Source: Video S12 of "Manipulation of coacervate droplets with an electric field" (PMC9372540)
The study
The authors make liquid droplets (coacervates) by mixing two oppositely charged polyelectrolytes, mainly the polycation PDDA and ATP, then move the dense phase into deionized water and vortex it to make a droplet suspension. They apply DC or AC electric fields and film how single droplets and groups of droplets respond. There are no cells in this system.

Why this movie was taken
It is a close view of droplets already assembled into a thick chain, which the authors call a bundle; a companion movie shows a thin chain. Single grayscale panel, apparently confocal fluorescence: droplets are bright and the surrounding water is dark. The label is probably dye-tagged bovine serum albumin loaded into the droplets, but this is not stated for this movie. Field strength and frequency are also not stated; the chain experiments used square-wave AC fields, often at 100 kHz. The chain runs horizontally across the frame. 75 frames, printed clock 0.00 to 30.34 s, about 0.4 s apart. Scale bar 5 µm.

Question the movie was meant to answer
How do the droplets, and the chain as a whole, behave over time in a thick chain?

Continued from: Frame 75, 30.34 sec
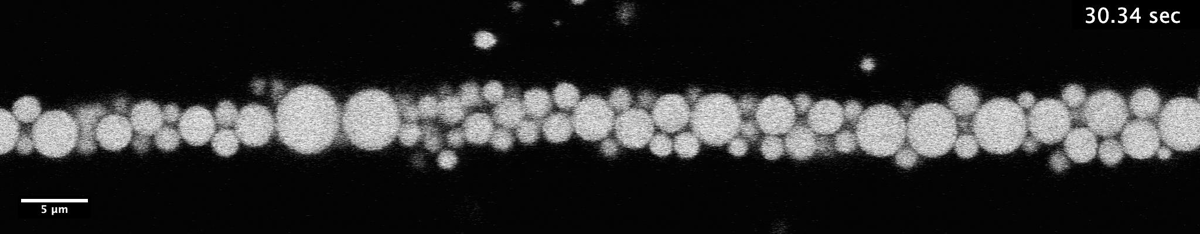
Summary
PDDA and ATP condense into liquid droplets, which an AC field probably polarizes into induced dipoles that attract end to end. Thermal motion opposes this attraction, and a surface layer altered by deionized water probably resists fusion. The movie opens with the bundle already built. From 0 to 30.34 s its large droplets keep their order. Touching large neighbours hold their spacing along the bundle to about 0.05 µm, but shift sideways against one another by 0.2 to 0.3 µm, at times by half a micrometre (10.25, 17.22 s); single droplets wander by about 1 µm overall. Small droplets rearrange constantly, moving through the focal plane, entering and leaving crevices, and hovering at the edge. One was probably captured at 8.61 s, then loosened. Others moved off by about 2 µm (6.56 s) and 2.5 µm (18.45 s). Others drifted out and came back (26.65, 28.70 s). No fusion was visible. The bundle is therefore a backbone that is firm along its length and flexible across it, with a loosely bound, exchanging population of small droplets.

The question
The movie answers this partly. It shows clearly that a thick chain persists for 30 s: the same large droplets lie in the same order at 0.00, 9.43, 15.17, 22.55 and 30.34 s, still round and unmerged. It also shows that small droplets are mobile and reversibly held (8.61–10.25, 17.63–18.45, 25.42–28.70 s). It does not show how the bundle formed, whether it grows, or how it differs from a thin chain. One optical plane cannot separate loss from movement in depth, so exchange rates are unknown. This movie has no field-off stretch, but in the paper's field-off movie (Video S6) similar chains loosen within tens of seconds and keep spreading, which supports field-driven attraction. In Video S1, much larger droplets kept in their supernatant do merge, consistent with a fusion barrier gained in deionized water. Neither was filmed under this movie's conditions, so both causes remain inferred here.

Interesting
1. Crevice occupancy may depend on size and site. A droplet of about 2 µm stays in the upper notch between two large right-hand droplets in all the frames shown. The crevice under the neighbouring pair holds a smaller droplet in focus to about 8 s and again from 12.7 s, with dim or shrunken cross-sections in most frames between, so it was probably bound throughout. Smaller droplets elsewhere come and go. Confidence is moderate; residence times from fast 3D tracking across field strengths would test it.

2. Droplets touch for 30 s without fusing, suggesting a surface barrier. Confidence is high for the absence of visible fusion, low for the cause. Adding salt, or bleaching one droplet to look for exchange with its neighbour, would test it.

3. The crowded stretch, which lacks large droplets, may act as a flexible joint: the large droplets flanking it move about 0.2 to 0.25 µm apart, mostly in the first 20 s. Confidence is low, since two other stretches between large droplets lengthen by about 0.13 µm. Comparing strain in segments of different droplet size would test it.

